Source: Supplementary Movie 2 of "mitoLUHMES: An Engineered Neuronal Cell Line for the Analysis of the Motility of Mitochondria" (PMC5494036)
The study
The authors engineered LUHMES cells, a human embryonic mesencephalic line that can be differentiated into post-mitotic neurons, to carry two fluorescent proteins. They film mitochondria in the living neurites by fluorescence microscopy (60x oil objective), in untreated cells and in cells given the neurotoxins CCCP or 6-OHDA.

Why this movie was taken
It is one of several movies made to show the behaviour of individual mitochondria, not for the statistics. It shows part of a neurite of a differentiated mitoLUHMES cell in a single panel. GFP (green) fills the cell and outlines the neurite; DsRed2 targeted to mitochondria appears orange-red. In the paper's main recordings GFP was captured only once; whether that holds here is not stated. No toxin is mentioned for this movie. The acquisition clock is printed in seconds, from about 747 to 946 s. The authors added an arrow and a text label. No scale bar is given.

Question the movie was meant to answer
What do individual mitochondria in the neurite do over time, in position, shape and number?

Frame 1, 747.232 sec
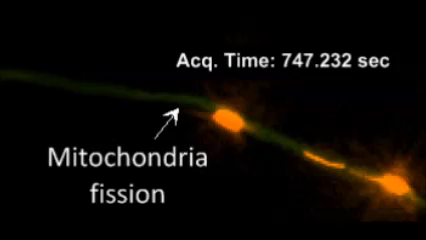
The neurite of this human dopaminergic-type neuron is a narrow cable that must be supplied with mitochondria along its length, for ATP and calcium buffering. In neurons generally, kinesin motors carry mitochondria outward along microtubules and dynein brings them back, while anchoring proteins hold many in place. Drp1 constricts and divides mitochondria; mitofusins and OPA1 fuse them. Cytosolic GFP marks the neurite and matrix-targeted DsRed2 marks the mitochondria, so the movie can follow their position, shape and number. The authors' label promises a fission, but one frame cannot show it.

At this moment the mitochondria are unevenly distributed. Two compact, very bright bodies sit along the neurite, probably clusters or thick mitochondria at parked sites, though saturated signal hides whether each is one organelle or several. Between them lies a slender mitochondrion stretched along the neurite axis, the shape expected in so narrow a process, and a fainter strand links its neighbourhood to the farther body. A dim streak tapers from the nearer body toward the arrow, beside the GFP outline. Similar faint rays fan out around both saturated bodies, so it is more likely glare than a mitochondrial tubule. Beyond it, the neurite has no obvious mitochondria.

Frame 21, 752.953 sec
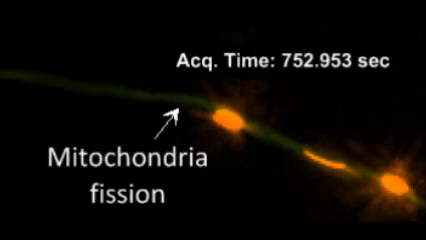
A thin, dim mitochondrion is travelling along the neurite, leaving the farther bright body and heading toward the parked slender mitochondrion. The gap ahead of it closes first, by about 748.8 s. Its rear end then pulls clear of the body at about 749.6-750.4 s, and by 753 s only a short faint tail still shows beyond the slender mitochondrion's tip. Because both ends advance the same way, this is probably motor-driven transport along microtubules rather than shrinkage of a tethered tubule. The "linking strand" is therefore better read as a mobile organelle. It may have passed through the body or split from it, but saturated signal there hides which.

The slender mitochondrion and both bright bodies stay put, so motile and anchored mitochondria share this stretch. As the traveller's rear comes in, a step of added DsRed2 signal advances along the slender mitochondrion and is about halfway by 753 s. The traveller is therefore probably sliding alongside it, its light adding to its neighbour's; overlap alone does not exclude fusion. Kinesin or dynein cannot be assigned without knowing where the soma lies.

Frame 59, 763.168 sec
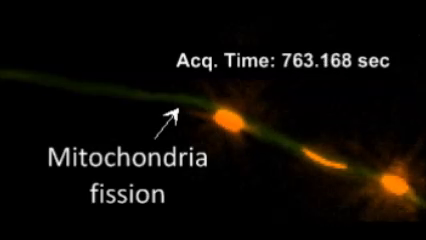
The travelling mitochondrion draws fully alongside the parked slender one and halts there for several seconds. Added DsRed2 signal reaches the slender mitochondrion's leading tip by about 755 s, while the dim tail behind shortens and is nearly gone by 759 s. From then to about 761 s the slender mitochondrion is about a quarter to a third brighter along its whole length, as expected if two organelles of nearly equal length lie side by side. In other neurons, transported mitochondria often pause when motors detach or compete, or when they meet a stationary organelle in a narrow process.

Between about 761.6 and 763.2 s the stack begins to slide apart. A tip reaches forward toward the nearer body and, at the same time, the extra brightness leaves the slender mitochondrion's opposite end, while that end itself holds. Front and rear of the traveller are thus moving off together, which resumes the original direction and favours sliding past a neighbour over a tubule being pulled from it. Both bright bodies stay anchored.

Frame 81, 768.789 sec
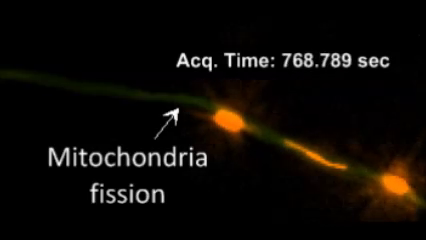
The travelling mitochondrion is moving again, emerging from beside the parked slender one and continuing toward the nearer bright body. Over these 5.6 s its DsRed2-labelled tip advances by more than a third of its own length along the GFP-filled neurite without retreat, while the slender mitochondrion's opposite end stays fixed. The advance is gradual, as expected if motors have re-engaged a microtubule after the halt.

Its rear can be followed too. The extra brightness along the slender mitochondrion withdraws from the far end forward by about the same distance as the tip gains, so a whole organelle is moving at constant length. The emerged part is dimmer than the parked organelle. Complete fusion would be expected to let matrix proteins mix; in HeLa cells photoactivated matrix GFP fills its compartment within about 2 s (PMC3981180). Two separate mitochondria sliding past each other therefore fit better than a tubule drawn from the parked one. Both bright bodies remain anchored.

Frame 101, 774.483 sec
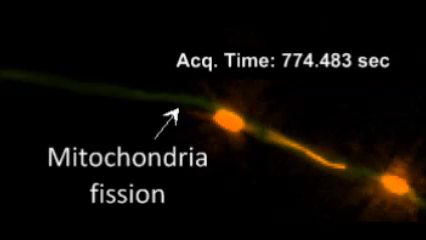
The travelling mitochondrion slides out past its parked neighbour toward the nearer bright body, closing roughly 40-50% of the gap that remained. Its DsRed2-labelled front makes its largest advance between about 769.7 and 771.4 s, then creeps forward and nearly stops by 774 s. Such bursts and slowdowns fit motors that engage and pause on microtubules, although drag from a crowded, narrow neurite could also slow it.

The traveller's rear, marked by the step in brightness, runs along the slender mitochondrion and reaches its leading tip by about 772 s. The front slows at about that time, and the rear stays in contact with the tip, so the two may be sticking end to end.

The slender mitochondrion is now back within about 5% of its brightness before the encounter, and the traveller is still dimmer. Lasting exchange of matrix DsRed2 is therefore not seen, which favours passage over complete fusion. The traveller's leading end looks broader and more diffuse, probably because it runs slightly out of focus. Both bright bodies stay anchored.

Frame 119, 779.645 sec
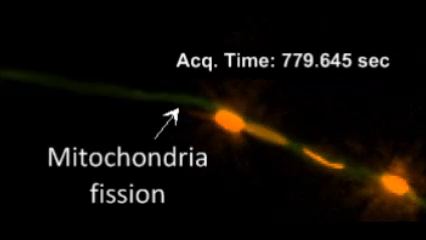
The travelling mitochondrion comes free of its parked neighbour and reaches the nearer bright body. The joined stretch thins, then breaks between about 776.2 and 777.9 s; the GFP-filled gap left behind roughly doubles by 779.6 s as the traveller's rear follows its front. Just before the break the parked mitochondrion's far end is drawn toward the traveller by about 6% of the organelle's length, from about 774 to 778 s, while neither bright body shifts this way. The traveller therefore seems to have tugged on it, so the two were probably stuck together at their tips, by membrane contact, a shared tether or a brief fusion.

The break falls where the brightness step had come to rest, and the two organelles still differ in DsRed2 signal, so full matrix mixing is unlikely. Division of a briefly joined tubule could still look like this.

Once free, the traveller looks broader and fainter at its peak, but its length and its DsRed2 signal per unit length hardly change, so defocus explains this better than a change of shape. Its front now meets the anchored body; contact alone does not show fusion.

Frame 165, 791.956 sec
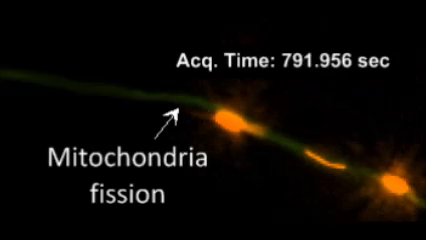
The travelling mitochondrion is drawing in alongside, or into, the nearer bright body, much as it earlier slid up beside the parked slender one. Its rear advances so that the exposed DsRed2-labelled part falls by about 60% and the GFP-filled stretch behind it widens. Nearly half of this advance comes by 783 s. The rear then slows, nearly stalls around 787-790 s, and moves further by 792 s. Motors still pulling against crowding, or against tethers at the anchored site, would probably give this pattern.

The front is hidden in saturated signal, so passage over the body, fusion with it, and compaction against it all remain possible. The traveller's length when last fully visible exceeds its exposed part by somewhat less than the body's width, so an uncompressed traveller would just fit with its front still hidden. Nothing new emerges on the far side.

The parked slender mitochondrion slides back by a few percent of its length over about 10 s, toward the place it held before it was tugged. This slow return fits a compliant tether and shows that the traveller now moves independently of it.

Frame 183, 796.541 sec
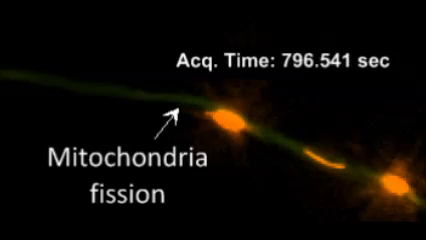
The travelling mitochondrion finishes drawing into or over the nearer bright body, and almost at once something starts to emerge on the body's far side. The traveller's exposed DsRed2-labelled rear shortens steadily through about 795 s and is nearly gone by 796.5 s, leaving GFP-filled cytoplasm behind it. From about 795.7 s a small, bright point projects from the opposite end and lengthens toward the arrow.

Entry on one side and emergence on the other, in the same direction, favour the traveller sliding past an anchored organelle, as it did at the slender mitochondrion. The distances agree: when the point appears, the span from the disappearing rear to the point is close to the traveller's own length. The point is narrower and brighter than the traveller was on entering, which a return to focus could explain. A tubule pulled from the body by motors, perhaps after fusion, is possible but would have to start by coincidence at this place and moment. The dim streak beside the body stays where it was, just beside the new point, which fits fixed glare. The slender mitochondrion and farther body remain parked.

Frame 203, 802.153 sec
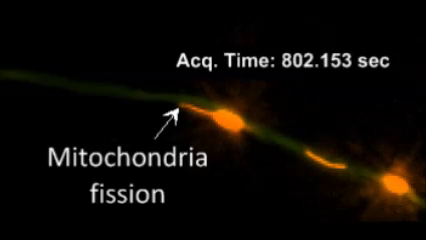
A long, thin mitochondrial strand now reaches from the nearer body to the arrow, most probably the traveller sliding out past the body with motors acting at or near its tip. The DsRed2-labelled tip advances throughout these 5.6 s at a fairly even pace without retreating, so the small point becomes a strand several times longer. This contrasts with the traveller's slow, halting entry and suggests that the advancing end meets little resistance.

The strand's signal per unit length, summed across its width, matches that of the traveller before it reached the body, so its narrow, bright look comes from better focus rather than from more matrix protein. Its length, now nearly that of the traveller, also fits. The body neither follows nor visibly shrinks. In other cells, KIF5B can pull thin tubules from mitochondria (PMC7478960), so a tubule from the body is not excluded while saturation hides the strand's base. Only a faint trace remains on the entry side, perhaps glare. No constriction or break is visible, so fission has not occurred. The strand runs beside the GFP outline, consistent with GFP captured earlier. The other mitochondria remain parked.

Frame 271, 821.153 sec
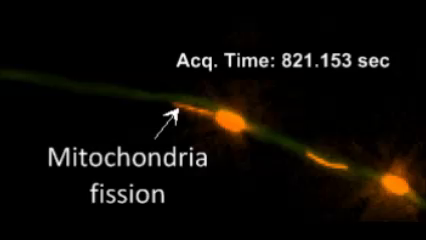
The strand past the nearer body has almost stopped advancing, probably because its leading motors have paused or because something at its rear now holds it. The DsRed2-labelled tip moves slightly beyond the arrow, mostly by about 806 s, then barely creeps for the next 15 s. It does not snap back, so something still holds it, perhaps microtubule-bound motors or a tether.

Meanwhile the strand's base narrows and dims where it joins the body, partly by about 807 s and again after 815 s, replacing the earlier broad taper. The distance from tip to base is now the traveller's full length. The narrowing is therefore best explained by the traveller's rear arriving at the body's edge and resting against it; a neck forming on a tubule could look the same. The strand still reaches the body.

A second, weaker dip in DsRed2 signal appears near the middle of the strand, which earlier was almost even. By 818-824 s the signal there is nearly a fifth lower than on either side. It may mark local thinning, but the strand is continuous and no fission has occurred. The slender mitochondrion and farther body remain essentially parked.

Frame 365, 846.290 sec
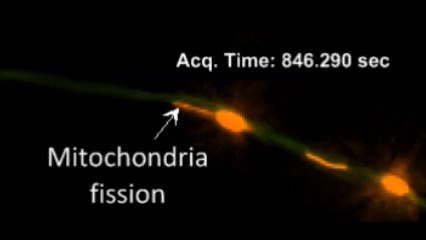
The strand between the nearer body and the arrow is held in place for 25 s, but it is changing inside: a dim spot near its middle deepens. The DsRed2 signal there is about 15% below its surroundings at 834-840 s and nearly 30% below by 846 s, while the stretch ahead of it brightens and the stretch behind dims somewhat. The traveller showed an even signal along its exposed part before it reached the body, so this probably develops during the hold. Local constriction of the matrix would do this. Drp1 and the ER commonly narrow mitochondria before they divide, but neither is labelled here, and a change of tilt or focus could contribute.

The strand's tip stays just beyond the arrow, so active pulling has probably given way to a tether or to motors stalled on their microtubule. A tubule stretched elastically and then released would be expected to shorten, and this one does not. The base against the body does not progress to a break, as expected if the traveller's rear simply rests there.

The body and the slender mitochondrion's near tip shift only marginally, and the farther body stays parked. No fission has occurred.

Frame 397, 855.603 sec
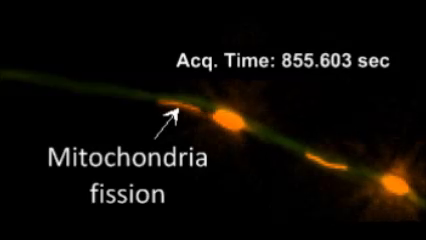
The strand leaves the nearer body and moves on as its own mitochondrion. After holding still to about 852 s, its DsRed2-labelled tip starts forward by 854 s; by 855 s the base has parted, and by 855.6 s the rear has moved well clear. Tip and rear advance by nearly the same distance, so the whole strand shifts as a unit. Renewed motor pulling probably caused this, so the held state was a pause.

The freed strand is as long as the traveller that entered the body about a minute earlier, carries a similar signal per unit length, and leaves the body no smaller. It is therefore most probably that traveller, completing its passage, rather than a new tubule cut from the body. In cultured cells, pulling can draw a thin tail from a mitochondrion and detach it (PMC10998583), so this is not excluded. The body creeps slightly toward the strand from about 852 s, which suggests that the two adhered, as the traveller and the slender mitochondrion seemed to.

The gap lies at the body, not at the arrow. A faint line left in it lies where the dim glare was before the strand appeared, so it is not evidence of a thread. The strand's mid-length dim spot has moved forward with it. The slender mitochondrion and farther body stay parked.

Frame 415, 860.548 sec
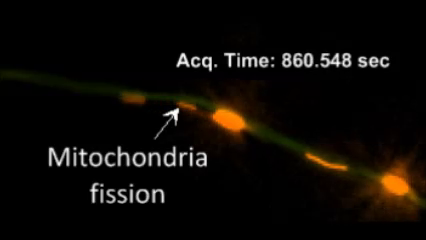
The strand divides in two near the arrow, and the leading part is carried off while the trailing part stays behind. At 856.7 s its tip is still edging forward with the strand continuous, but its rear stops there; by 857.3 s a gap has opened mid-strand, and it widens steadily to 860.5 s. This matches the authors' fission label.

The two DsRed2-labelled pieces together equal the strand's former length, in a ratio of about 4:3, and the gap opens at the dim spot that deepened during the hold and travelled with the strand. Because that organelle had looked even before it reached the body, division of one mitochondrion is favoured over the parting of two that had lain end to end, though such a pair can look fused without sharing matrix (PMC3981180). Probably motors pulled the front against a held rear while the fission machinery, with Drp1 unlabelled here, cut the narrowed site.

The rear piece does not recoil, so something holds it. The freed piece looks broader and dimmer, but it keeps its length and its signal per unit length, so defocus is likely. Fission has thus apparently released a mobile mitochondrion while leaving a resident one.

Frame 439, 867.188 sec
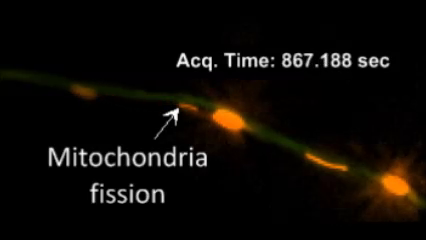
The freed mitochondrion is now being transported as an independent organelle, continuing in the direction in which the strand and the earlier traveller moved. Its DsRed2-labelled front and rear advance together by a little over two of its own lengths in 6.6 s. It neither stretches nor trails a visible thread, so the separation at the arrow is complete at this resolution. Transport is fairly sustained, slowing briefly around 865 s and then recovering without reversal. One motor type probably dominates on the microtubules, with that slowdown reflecting momentary detachment or drag. This smoother run contrasts with the halting passage beside parked mitochondria and fits the stretch ahead having no obvious obstacles.

The piece left at the arrow neither follows nor retracts, which suggests that it is held, perhaps by a tether or by disengaged motors. The faint line between it and the nearer body is no brighter than the glare there before the strand appeared, so no link between them is shown. The two pieces have therefore taken different fates, one motile and one resident. The bright bodies and slender mitochondrion remain parked.

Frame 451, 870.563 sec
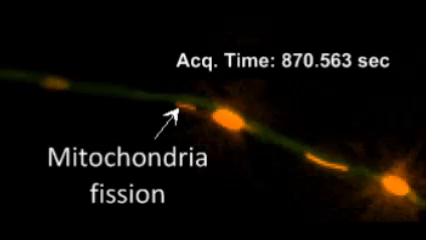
The freed mitochondrion is in a sustained run along the neurite, still heading away from the site of division. It covers roughly one of its own lengths in 3.4 s, slightly slower until 868 s and then at a nearly constant pace, without pausing or reversing. Its DsRed2-labelled front and rear keep their spacing, so it is being carried as a compact unit rather than stretched. One motor type, kinesin or dynein, probably remains dominant, with several motors sharing the load; the direction relative to the soma is still unknown.

The organelle moves from the edge of the GFP outline to its centre and turns to follow the neurite's axis. It may be following a curved microtubule track, or the mismatch between the GFP outline and the current neurite position may simply be smaller here.

The piece left at the arrow edges forward only marginally at the end, too little to call renewed transport. The two bright bodies and the slender mitochondrion stay parked.

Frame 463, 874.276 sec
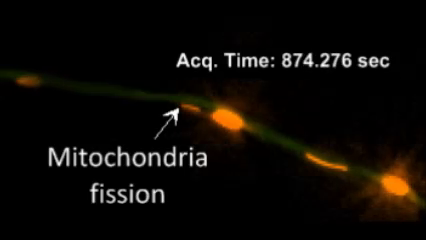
The two products of the division at the arrow now move in opposite directions. The freed mitochondrion continues its run away from the division site, covering nearly one and a half of its own lengths in 3.7 s without pausing or reversing. It moves fastest between about 872.3 and 873.7 s, perhaps as motor engagement or drag changes. Its length is unchanged while its DsRed2 signal becomes brighter at the front, most simply a return toward focus.

The piece left at the arrow slips back toward the nearer body by about a quarter of its length, in small steps. Both its ends shift together, so it is moving rather than shrinking, and the parked mitochondria hold still, so neurite drift is unlikely. It is therefore only loosely held. Motors of the opposite polarity may be moving it, or a tether may be drawing it in; no DsRed2-labelled link to the body is resolved. Such movement, beginning some 14 s after the cut, is unlike immediate elastic recoil.

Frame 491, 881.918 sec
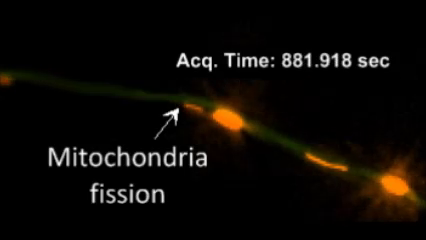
The freed mitochondrion interrupts its run with a pause of about three seconds, then resumes in the same direction and begins to leave the imaged stretch. It advances until about 876 s and holds nearly still until 879.3 s, with at most a marginal backward slip. By 880.1 s it is moving again, and by 881.9 s only its DsRed2-labelled rear remains in view. Its length barely changes through the stop and restart, so the whole organelle is halted and released. Nothing labelled blocks its path, so motors probably detached briefly or were opposed by the other motor type; an unlabelled obstacle or transient tether would look the same.

The piece left at the arrow slips slightly further toward the nearer body, with little change in length, mostly before about 877 s. This continued slow return fits a loose hold or weak pull, but no rejoining is visible. The bright bodies and slender mitochondrion remain parked.

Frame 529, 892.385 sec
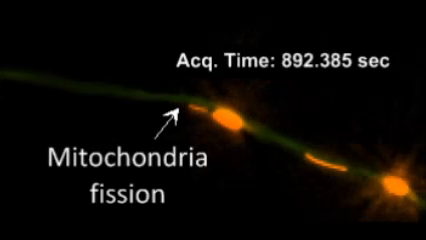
The freed mitochondrion completes its exit from this stretch of neurite, while its presumed sister keeps slipping back toward the nearer bright body. By 883.5 s only GFP-filled cytoplasm remains where the freed organelle's rear had been, and it does not return by 892 s, so the restarted run continued at least that far.

The piece left near the arrow moves by about a quarter of its length. It shifts slightly by 883.5 s, nearly holds until about 889 s, then makes most of its advance by 890.6 s and stops again. Both ends move together, roughly halving the gap to the body. Such a step after a long hold fits intermittent motor pulling or the release of a tether better than steady elastic recoil, though an unresolved link to the body could still be drawing it in. A narrow gap remains, so there is no refusion. The slender mitochondrion and both bodies stay parked.

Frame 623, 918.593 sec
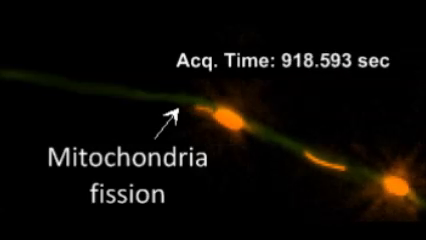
The presumed sister piece completes its return to the nearer bright body, then settles there. The remaining gap mostly closes by about 896 s and the last of it by about 900 s, after which the outer tip creeps by no more than about a tenth of the piece's length in some 18 s. The piece keeps roughly its former visible length and its signal per unit length, so it has moved back as a unit to abut the body rather than being absorbed into it. Stopping on arrival suggests that motors stalled or a tether at the parked site caught it.

Contact is not refusion: the junction stays dimmer than the piece's outer end, and glare from the saturated body could bridge a small gap. The body shifts very slightly away around 910 s and the tip hardly responds, which gives no sign of a rigid link.

The piece now projects from the body toward the arrow, but it is not the dim streak seen at the movie's start. It is about two to three times as bright and lies along the strand's former line, and the streak was still in place beneath the strand's path when strand and piece had left it. The resident piece is thus new to this site, left by the organelle that came past the body.

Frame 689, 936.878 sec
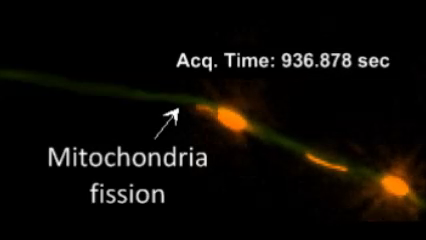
The mitochondria in this stretch are in a resident, nearly motionless phase: for about 15 s the returned piece, the nearer body, the slender mitochondrion and the farther body all hold their places. The piece's outer tip neither resumes its return nor moves out again, so arrival at the body was a lasting stop, probably through tethering or disengaged motors. No new DsRed2-labelled organelle enters the GFP-filled gaps, which shows how intermittent traffic is here.

By 936.9 s the nearer body and the slender mitochondrion have both shifted slightly away from the arrow, while the piece's tip and the farther body do not follow. A shared shift of two separate organelles suggests slight local movement of the neurite rather than transport of either one. The tip's failure to follow again argues against a rigid link, but video compression cuts the body's edge just there, so neither separation nor refusion can be read from the junction.

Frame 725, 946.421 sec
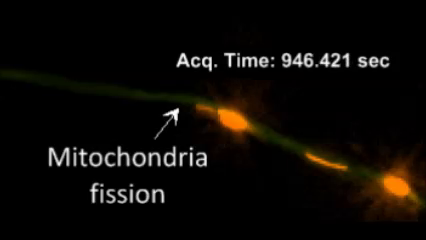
The mitochondria in this stretch stay parked to the end of the recording. The returned piece keeps its outer tip in place for these last 9.5 s, so it has now rested against the nearer body for about 45 s, which fits stable tethering or disengaged motors. The slender mitochondrion keeps its length, and no DsRed2-labelled organelle enters the GFP-filled gaps. The two bright bodies shift only marginally away from the arrow, more like slight neurite movement than transport.

The neurite ends with the same residents it began with, two bright bodies and a slender mitochondrion between them, plus one newcomer: a short mitochondrion beside the nearer body where at the start there was only faint glare. The simplest account is that one mitochondrion crossed the stretch past both residents, paused, and divided at the arrow, its front half leaving and its rear half staying. This supports the authors' label. Without a Drp1 or matrix-continuity marker, two mitochondria travelling end to end and then parting cannot be fully excluded, nor does contact at the body show refusion.

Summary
This stretch of neurite combines resident mitochondria with intermittent, probably microtubule-motor-driven traffic. Two bright bodies and a slender mitochondrion stay almost parked throughout. A dim mitochondrion leaves the farther body at about 750 s, lies alongside the slender one from about 755 to 761 s, slides past it, tugs it slightly and comes free at about 777 s. It disappears over the nearer body by about 796 s. Almost at once a strand emerges on the body's other side, reaches the arrow by about 802 s, then holds nearly still until 852 s. Its length and its signal per unit length match the traveller's, so it is most probably the same organelle. During the hold a dim spot deepens near its middle. The strand clears the body at about 855 s and parts at that spot, near the arrow, at about 857 s. The leading piece runs onward, pauses for about 3 s near 876-879 s, and has left by 883.5 s. The trailing piece slips back in steps, meets the nearer body by about 900 s and stays there to 946 s. Anchoring thus keeps mitochondria locally available while motors, and apparently fission, redistribute others.

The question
Position is clear: most mitochondria stay parked, while one crosses the stretch in one direction, and only the piece it leaves behind moves back (871-900 s). Shape changes little: the traveller keeps nearly the same length from the slender mitochondrion to the arrow, and its broad look at 779 s and again after 860 s is mostly defocus. Number probably rises by one. One strand becomes two pieces between 856.7 and 857.3 s, their lengths add up to the strand's, and the trailing piece is new to its site, because the dim streak seen there at the start is fixed glare. This supports the authors' fission; two organelles travelling end to end remain a less likely alternative. No fusion is demonstrated: the slender mitochondrion returns to its earlier brightness after the encounter. Saturated bodies cannot be counted.

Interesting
1. The division site seems to be marked in advance. The mid-strand dip in DsRed2 grows from about 7% (802-808 s) to nearly 30% (846 s), moves forward with the strand, and is where the gap opens once pulling resumes. Slow constriction followed by motor tension would explain this; in cultured cells, tensile force can drive Drp1-dependent fission (PMC10998583). Confidence is moderate from one event in compressed video. Labelled Drp1 and ER at higher resolution would test it.

2. The moving mitochondrion is halting beside residents (753-796 s) but mostly smooth along the empty stretch (860-876 s), and it drags the slender mitochondrion by about 6% of its length before letting go. Parked mitochondria may impede traffic by sticking to it. Confidence is low to moderate from one traveller. Many kymographs could compare speed and neighbour displacement, with outer-membrane label to show contact.

3. The separated pieces move oppositely, and the trailing one returns only from about 871 s, in steps, over about 30 s. Opposing motors or a tether at the body may draw it back. The movement is clear, its cause is not. Dynein or kinesin inhibition and membrane labelling could separate these.

